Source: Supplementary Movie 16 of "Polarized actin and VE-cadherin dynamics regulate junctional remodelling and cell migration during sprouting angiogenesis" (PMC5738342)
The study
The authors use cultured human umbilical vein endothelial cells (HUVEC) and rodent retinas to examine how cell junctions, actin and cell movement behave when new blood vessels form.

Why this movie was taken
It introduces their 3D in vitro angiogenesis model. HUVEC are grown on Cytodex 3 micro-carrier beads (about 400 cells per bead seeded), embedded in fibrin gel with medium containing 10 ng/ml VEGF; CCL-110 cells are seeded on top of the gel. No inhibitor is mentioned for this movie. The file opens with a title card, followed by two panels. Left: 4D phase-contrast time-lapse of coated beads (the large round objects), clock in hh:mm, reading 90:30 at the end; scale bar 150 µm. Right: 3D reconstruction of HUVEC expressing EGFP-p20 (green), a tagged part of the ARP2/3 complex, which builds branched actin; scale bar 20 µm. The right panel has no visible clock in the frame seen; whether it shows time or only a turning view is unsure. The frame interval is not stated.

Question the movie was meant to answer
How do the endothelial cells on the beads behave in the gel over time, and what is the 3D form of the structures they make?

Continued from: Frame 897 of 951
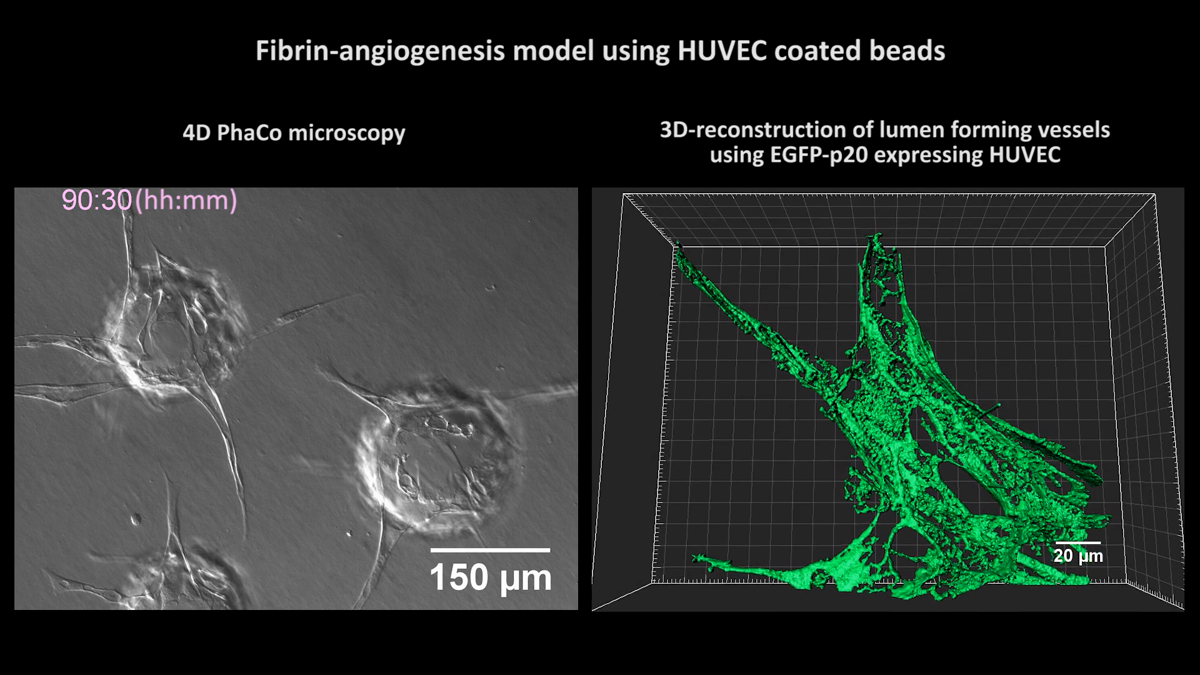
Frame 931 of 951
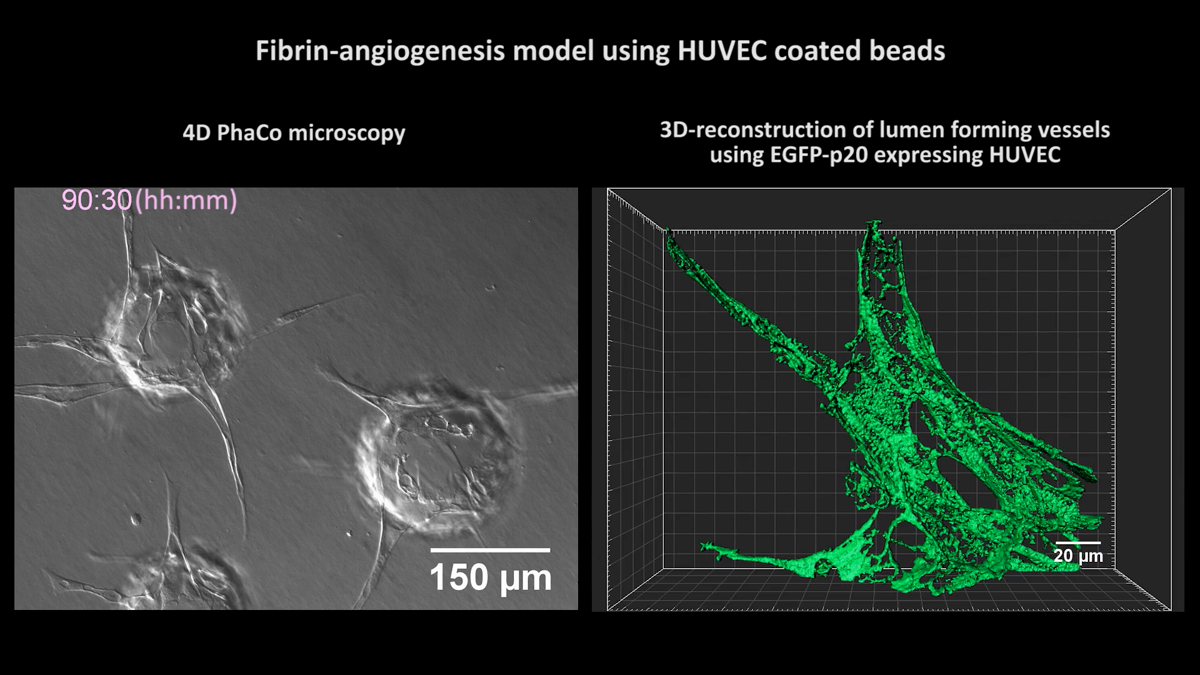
The endothelial cells show no new behaviour: the bead recording stays at 90:30, and the fixed p20 structure only turns the last few degrees to a straight top view.

The oval space keeps its outline and still shows background, so it passes through the full depth of the network, as expected where two strands separate and rejoin. The shorter branch keeps its two side walls about 15 µm apart, joined by thin strands. Its middle also looks dark from directly above, with no clear floor, so a tube there would need both its upper and lower walls to be thin or below the p20 threshold. That makes two bridged cells at least as likely as a hollow sprout, and I leaned too far toward a lumen before.

A straight spike on the outer strand shortens to nothing as the view aligns with the depth axis, which supports reading such spikes as reconstruction artefacts and not filopodia. The movie therefore shows branched 3D invasion, but still no enclosed lumen.

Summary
Endothelial cells on the beads act as a stand-in vessel wall, and VEGF, probably helped by fibroblast factors, drives them into the fibrin. In a similar HUVEC bead assay, cross-talk with skin fibroblasts is needed for stable sprouts with lumens [PMC5725907]. In other models, leading tip cells pull followers that stay joined to them; cell identity and borders are not resolved here.

Several short processes already existed at 00:00, but the longest early one and the neighbour's spike shortened and had gone by 06:00. A replacement emerged by 13:30 and advanced about 3 µm per hour from 20:00 to 39:00, its tip spreading into a fan late in that run. It stalled until about 45:30, gained roughly 60 µm by 65:00, then stopped and finally drew back by 10–15 µm. The neighbouring bead started late, adding sprouts from about 47:00, while its older thread thickened into a cord. A process visible from 51:00 first advanced close to 3 µm per hour, then about 2, and was still extending near 90:30. Sprouts from different beads did not visibly join.

The EGFP-p20 panel is one fixed structure being turned. It shows flattened, elongated cells in a branched network spanning about 60 µm in depth.

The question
The movie answers it partly. How the cells behave is fairly clear: between frames 77 (00:00) and 351 (90:30), bead cells invade unevenly, by extension, pausing, loss and replacement of sprouts, with some sprouts thickening behind their tips.

The 3D form is also clear in outline: frames 471, 581, 645 and 931 show diverging branches, thin bridges and a large opening through the network. The lumen announced in the title is not demonstrated. The smooth face beside the opening and the paired walls of the short branch are compatible with one, but gaps between strands would look alike. This movie has no cross-section, and its p20 panel has no timing. Supplementary Movie 17 shows what appears to be the same structure: p20 fills the cytoplasm around several dark nuclei, and a depth section shows curved walls that run to the edge of the stack rather than a clear closed ring. Part of any vessel wall may therefore lie outside the imaged volume.

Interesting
First, early processes vanish and several later ones persist, suggesting that leaders compete and that well-anchored ones last. Confidence is moderate: stepwise shortening favours retraction, but loss of focus could contribute, and some later processes are lost too. Mosaic labelling with full-depth imaging, with and without a Notch inhibitor, would test it.

Second, one sprout advances in bouts, and its fan-shaped tip folds back into a point before a pause. Outgrowth may wait for matrix opening or for followers to arrive, or a leader may be choosing between paths. I am fairly sure of the pauses, but not of their cause. Nuclear tracking with a fluorescent fibrin gel, plus protease or proliferation inhibitors, could separate these.

Third, two strands in the p20 network separate and rejoin around a hole about 35–40 µm long, crossed nearby by thin bridges. This could reflect fusion of neighbouring sprouts, splitting of one sheet, or a vessel whose thin walls fell below the p20 threshold. I am confident of the opening in the reconstruction, but not of its origin. Live 3D imaging with VE-cadherin, a membrane marker and an apical marker such as podocalyxin, viewed in cross-section, would distinguish them.

